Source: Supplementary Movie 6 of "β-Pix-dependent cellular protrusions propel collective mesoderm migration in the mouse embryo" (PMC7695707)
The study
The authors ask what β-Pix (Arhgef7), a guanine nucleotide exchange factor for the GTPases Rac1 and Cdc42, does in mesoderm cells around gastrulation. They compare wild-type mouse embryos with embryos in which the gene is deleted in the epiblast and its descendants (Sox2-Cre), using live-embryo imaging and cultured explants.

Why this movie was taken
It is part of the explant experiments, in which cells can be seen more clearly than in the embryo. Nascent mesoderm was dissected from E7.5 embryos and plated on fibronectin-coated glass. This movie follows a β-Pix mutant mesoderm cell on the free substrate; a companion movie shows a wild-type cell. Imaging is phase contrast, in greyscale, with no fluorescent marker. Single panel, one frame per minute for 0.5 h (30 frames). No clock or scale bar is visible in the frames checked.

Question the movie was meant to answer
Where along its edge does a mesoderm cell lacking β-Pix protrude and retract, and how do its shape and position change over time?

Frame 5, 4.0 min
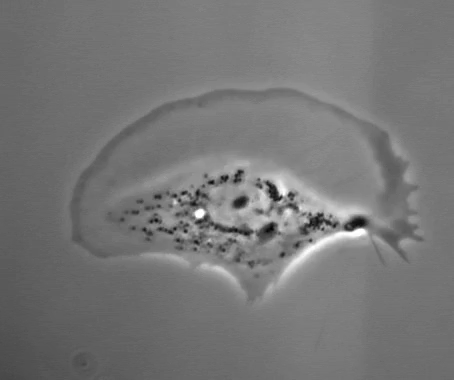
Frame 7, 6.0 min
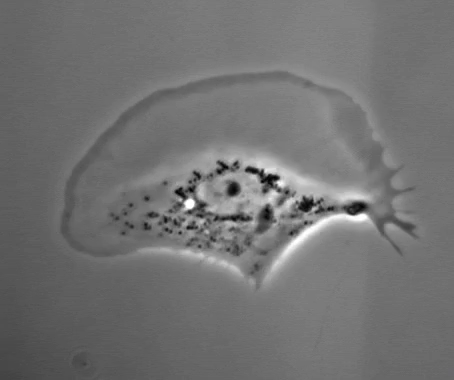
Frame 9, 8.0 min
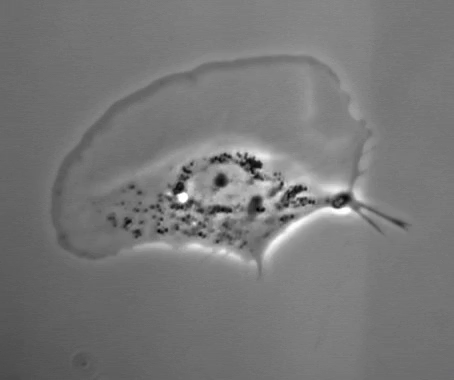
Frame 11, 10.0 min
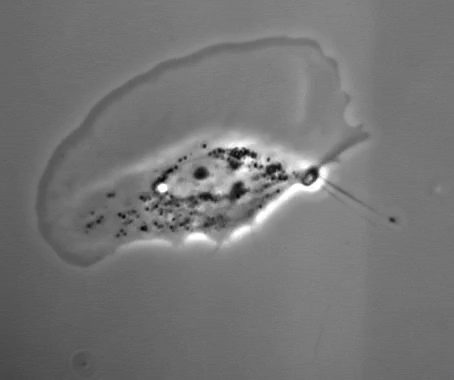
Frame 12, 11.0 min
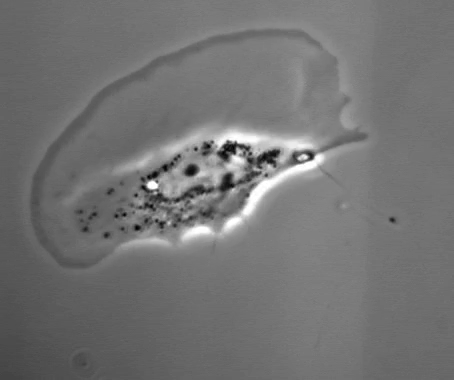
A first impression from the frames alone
Edge collapse may be one failure travelling around the perimeter. Seen: withdrawal starts at the flank (about 2-3 min) and reaches the margin near the front by 8 min, the front corner by 13-17 min, the middle front by 17-20 min and the visible leading shoulder by 27-29 min. Each stretch tends to lose its dark rim, become toothed, form concave scallops between spikes, then merge with its neighbour into a smooth arc. The margin ahead keeps advancing until the failure reaches it. Inference: this could be load passing from each failed adhesion to the next, or a lateral wave of contractile signalling (for example Rho spreading where Rac is not held up). It would turn the cell and shrink its front without any new front forming.

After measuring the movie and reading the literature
Front collapse sweeps along a turning mutant cell
In one closely measured mutant cell the front edge gives way in order from one end towards the other, in two bursts separated by a near-pause, while the opposite end keeps extending and the cell swings round; what links one collapsing stretch to the next is untested.

The cause could not be tested: there is no spike cutting, no Rho, Rac, myosin or adhesion signal, and too few cells. What follows is mainly a description of one cell.

A migrating cell can turn by moving the border between its protruding front and its retracting rear. The first reader proposed that in this beta-Pix mutant mesoderm cell the border moves as one failure travelling round the edge.

The order is real in this cell. I outlined all 30 frames and plotted edge velocity against bearing. A sloped border separates advance from retreat, from 6 degrees at 2 min to 150 degrees at 26 min. Drift does not explain it. Collapsing stretches become toothed, then scalloped between spikes.

Several measurements go against a single travelling failure. The border nearly stops at 6-12 min. The second sweep opens as a notch and spares a flank patch, which becomes the tail fan. Before that sweep the front slows over about 30 degrees, and a few neighbouring sectors reverse out of order. The far side of the front keeps extending, from 184 to 250 degrees. The front did not stay shorter after the first sweep (96, 84, 96 um); only the second shortened it.

A rigid turn accounts for part of the order. Body heading turns and pauses with the border, but a bright granule turns steadily throughout, so I cannot say that collapse steers the cell. The concave edge, the stepwise border and the later narrowing need more than a rigid turn.

An ordered sweep appears in 2 of 3 mutant cells inspected: this one and one in Movie 4, partly judged by eye. The third breaks its front in the middle. The single wild-type cell of Movie 5 has similar scallops, on both flanks at once, with no sweep. Dependence on the mutation is therefore not shown.

The source paper reports the broad front, turning and likeness to keratocytes; Fig. 3f overlays two times, apparently before the front collapses. I did not find the sequence in what I read. The nearest opened relative is the travelling protrusion wave of strongly adhering keratocytes; a stepwise collapse that leaves a bypassed patch as the tail is what remains new.

My reading is a keratocyte-like turn by uneven loss and gain of front (about 65%, this cell). Adhesion load, Rho/Rac signalling and whole-cell tension remain open. Cutting a spike, to see whether the next stretch fails early, would be the telling test. This is a well-measured case of a known kind.

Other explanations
1. Rigid turn (order is geometry only). FOR: border and heading turn the same way; the granule turns steadily; front length unchanged over the first sweep. AGAINST: by the end the border-to-heading angle has narrowed from about 100 to about 50 deg, the edge becomes concave and the border moves in steps. It may explain much of phase 1; about 15% as the whole story.
2. Load passing between adhesions. FOR: scallops mostly open in order between fixed spikes. AGAINST: bypassed patch, near-stall, broad slowing before failure. Untested; about 30% among mechanisms.
3. Lateral Rho/Rac or contractile wave. FOR: broad slowing ahead at 12-14 min. AGAINST: no reporter, no constant speed. Untested; about 25%.
4. Whole-cell limit (tension or material drawn by the extending far end). FOR: far end extends throughout. AGAINST: does not by itself give order. Untested; about 25%.
5. Independent collapses at random. FOR: mid-front break in another mutant cell; small order reversals. AGAINST: ordered border here. About 10% for this cell.
6. Artefact. AGAINST: static mark and outlines. Under 3%; the mark may lie in the optics, and an attempt to track a substrate speck failed.
Rivals 2-4 are mechanisms beneath the best description.

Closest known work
Nearest opened: PMC3086868 (passages): keratocytes at high adhesion are large and asymmetric, with travelling waves of protrusion along the leading edge (period 100-400 s). Same: an edge state travels along a fan-shaped front. Left as new: a single, stepwise collapse with a stall and a bypassed patch that becomes the tail, in a mouse mesoderm cell.
PMC5705165 (passages): model of turning by asymmetric myosin. Same: turning from the balance of contraction and protrusion. Differs: no scalloped, stepwise collapse in the passages read.
PMC7380942 (passages): Rho/Rac waves from front to rear. Differs: direction and signal.
PMC3305346 (abstract only): curvature waves from front to back in Dictyostelium.
PMC7695707 (source, passages): broad front and turning.
The search covered titles and abstracts of open papers only.

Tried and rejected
Substrate-speck tracking failed. Column-wise maximum extension kept only as a cross-check, since a turn alone would order it. Late rim darkness rejected for halo. Segmentation of Movie 4 frames 34-40 failed, so by eye. Wild-type mean bearings are noise-dominated; only strong sectors used. My earlier statement that heading and border pause together is withdrawn as general: it holds for the body centroid, not for the granule. My earlier statement that the front shortens throughout is also withdrawn: only the second sweep shortens it.

